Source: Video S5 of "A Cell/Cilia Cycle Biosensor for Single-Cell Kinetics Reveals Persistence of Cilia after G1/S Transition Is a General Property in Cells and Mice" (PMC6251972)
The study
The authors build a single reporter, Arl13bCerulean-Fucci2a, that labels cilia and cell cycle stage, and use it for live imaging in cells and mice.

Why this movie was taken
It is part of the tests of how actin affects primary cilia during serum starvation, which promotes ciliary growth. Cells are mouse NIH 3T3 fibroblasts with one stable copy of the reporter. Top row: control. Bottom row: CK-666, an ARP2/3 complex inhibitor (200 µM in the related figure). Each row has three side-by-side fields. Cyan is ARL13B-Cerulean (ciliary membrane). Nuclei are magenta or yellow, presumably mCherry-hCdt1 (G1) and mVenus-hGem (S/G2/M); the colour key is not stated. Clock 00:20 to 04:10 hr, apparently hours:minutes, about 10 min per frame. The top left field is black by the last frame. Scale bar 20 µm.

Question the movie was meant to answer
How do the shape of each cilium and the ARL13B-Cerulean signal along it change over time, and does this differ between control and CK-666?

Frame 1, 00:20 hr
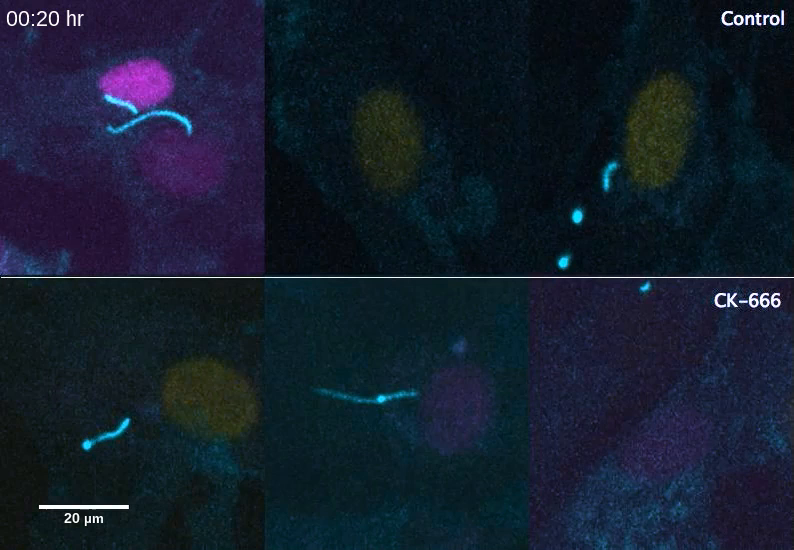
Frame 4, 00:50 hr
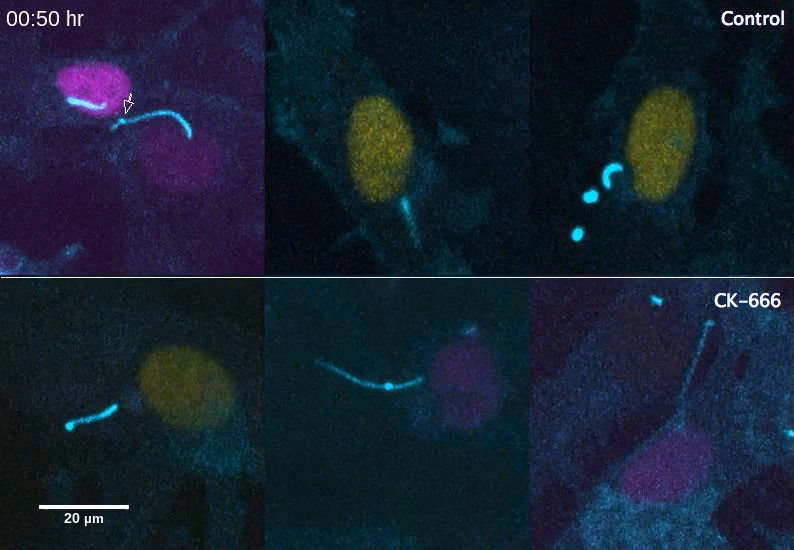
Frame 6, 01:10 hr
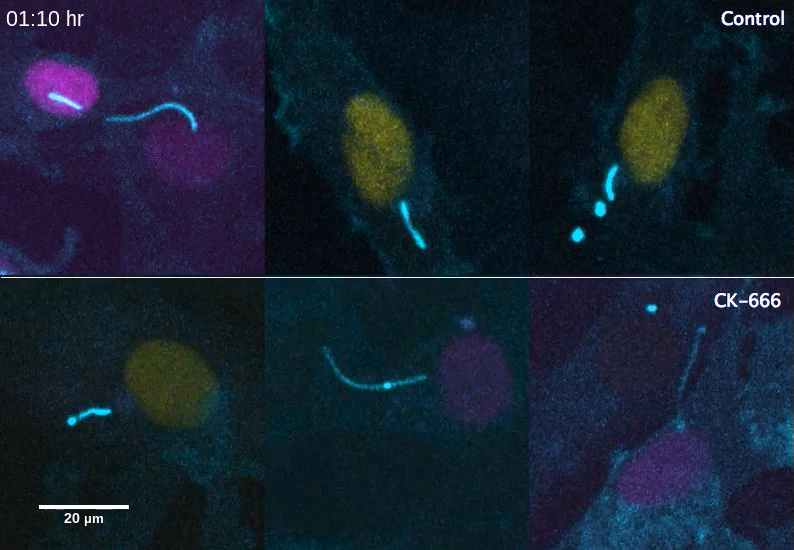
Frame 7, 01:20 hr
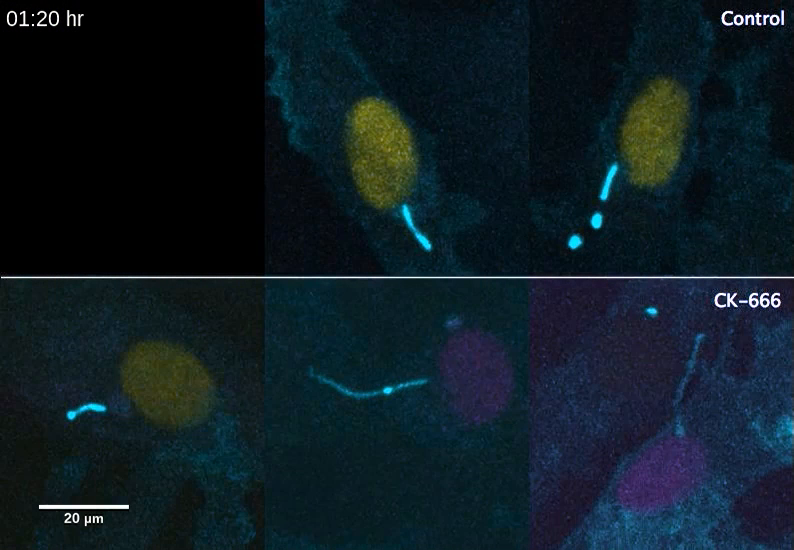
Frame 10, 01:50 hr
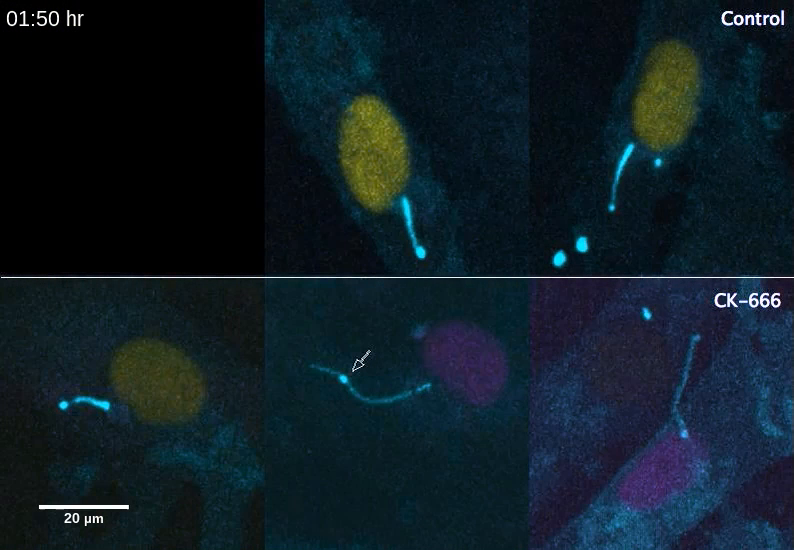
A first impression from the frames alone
Terminal bulbs sort with the probable S/G2/M nuclear signal rather than with CK-666. Seen: the three followed cilia beside probable hGem nuclei (two control, one CK-666) all carry an ARL13B-rich bulb or bead at the tip for long periods. The long cilia beside probable hCdt1 nuclei (control and CK-666) have thin or plain tips and at most a bead along the shaft. The third CK-666 process, beside a probable hCdt1 nucleus, is a partial exception because its tip has a faint spot. Established: in other cells, ciliary tip shedding is linked to cell cycle re-entry. Inference: tip swelling may be a cell cycle state of the cilium, and cell cycle stage could confound the control versus drug comparison. The sample is very small.

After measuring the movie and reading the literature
Ciliary tip bulbs do not follow cell-cycle colour
Swollen cilium tips seem to go with dividing-stage nuclei in this six-panel movie, but over three movies bulbs appear in 3 of 5 scorable S/G2/M cilia and about 6 of 9 G1 cilia, so a strict sorting is refuted, though the sample is too small to exclude a weak bias.

A primary cilium can swell at its tip before a piece is pinched off. The first reader saw bulbs on cilia beside yellow (S/G2/M) nuclei and not beside magenta (G1) nuclei, and proposed that swelling is a cell cycle state.

What could not be tested comes first: these movies hold a handful of selected cells, so bulb frequency by stage, matched for length and drug, cannot be measured. A weak bias stays open. A strict sorting can be tested, and it fails.

In this movie 3 of 3 yellow cells have a bulb at some time, against 2 of 4 magenta cilia, one of those a single frame beside a drawn arrow. That is the tendency the reader saw. But both yellow control cells are plain early, and one loses its bulb while still yellow: 1.13 at frame 1, 6.18 at frame 15, 0.55 at frame 19.

In Video S4, 3 of 3 scorable cilia on cells that start magenta have end bulbs. The clearest is a purely magenta control cell whose tip index rises from 1.28 to 3.35. One cell is followed as it gains the S/G2/M signal, and its bulb is already there beforehand. In Video S3 a magenta cell swells and sheds its tip, while 2 of 2 scorable yellow cells have plain cilia. Over three movies that is 3 of 5 yellow and 5-6 of 9 magenta. The colour key is as assumed.

Several measurements lean the other way. The highest values, 6.0 and 6.2, are yellow. The index in the followed cell rises further as its nucleus turns. In two magenta CK-666 cilia the opposite end outscores the tip, so these are weak counterexamples. The high yellow values also owe much to a dimming, stretching shaft, because the base ratio rises with them. The link with length is strong only while the bulb lasts; over all scored frames it is about 0.80 in one cell and 0.22 in the other. So stretching or tip adhesion as a cause is inference only.

The source paper reports swellings before scission in G1 cells and travelling bulges with CK-666, and plots no comparison by stage. It says G1 cells were the focus, yet 3 of 6 fields here have yellow nuclei, so the reader's caution about unmatched stages is fair. In glioma cells tip budding went with low Ki67, the opposite direction.

Seen: bulbs in both reporter states and both treatments, and plain cilia in yellow cells. Untested: cause, and any graded effect of stage. Limits: hand-picked cells, clipped display values, ends assigned by eye.

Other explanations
1. Bulb is an S/G2/M state of the cilium: for, 3 of 3 yellow cells in the main movie, higher peaks in yellow, index rising with green in S4 control left; against, bulbs in pure G1 cells (S4 control right; S3), plain cilia on 2 of 2 scorable yellow cells in S3, both yellow controls plain early. About 4%. 
2. Weak stage bias in bulb frequency or size: not excluded; 3/5 versus 5-6/9 has no power. About 15%. 
3. Display artefact (saturation, per-panel contrast, focus): yellow control nuclei brighten about 2-3 fold in red and green together (field 2 59/67 to 165/176), so focus or gain changes exist and could also dim shafts; but bulbs are resolved, persistent blobs. As sole cause about 5%. 
4. Contact with nearby bright particles in control field 3: tip ends beside two particles after f13, bead already there at f10-f11; may inflate f13-f17 in that field only. 
5. Reversed colour key: excluded by the paper.

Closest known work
Nearest: PMC6251972 (opened, source): same cells and reporter; swellings and tip scission in G1, with and without CK-666; stage not compared. Left as new: nothing positive, only the negative check that bulbs do not sort by reporter colour. 
PMC6219037 (opened): Arl13b:GFP glioma cells; tip budding on cells with absent or very weak Ki67, the opposite direction to the claim; no live cell cycle marker. 
PMC13390617 (opened; review): tip scission before resorption and actin-dependent scission. 
PMC8789910, PMC11724091 (not opened, abstracts): actin-dependent ciliary fission/ectocytosis. 
Nager 2017 and Phua 2017 known only through the source paper.

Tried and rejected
Automatic threshold/skeleton tracing cut faint tethers and was replaced by hand-seeded minimum-cost paths (a check rejected; checks used). A nuclear segmentation script failed; nuclear colour was read from fixed 17 px patches. mmc2 and mmc3 rejected for tip scoring. S3 tips were scored by eye only. mmc5 is a concatenation and repeats the main movie later; only its first segment (Video S4) was counted. The S4 scale bar was not found automatically, so S4 lengths are in pixels. The bulb-length correlation holds only on subsets chosen afterwards in field 3, so it is not used as evidence for a mechanism.

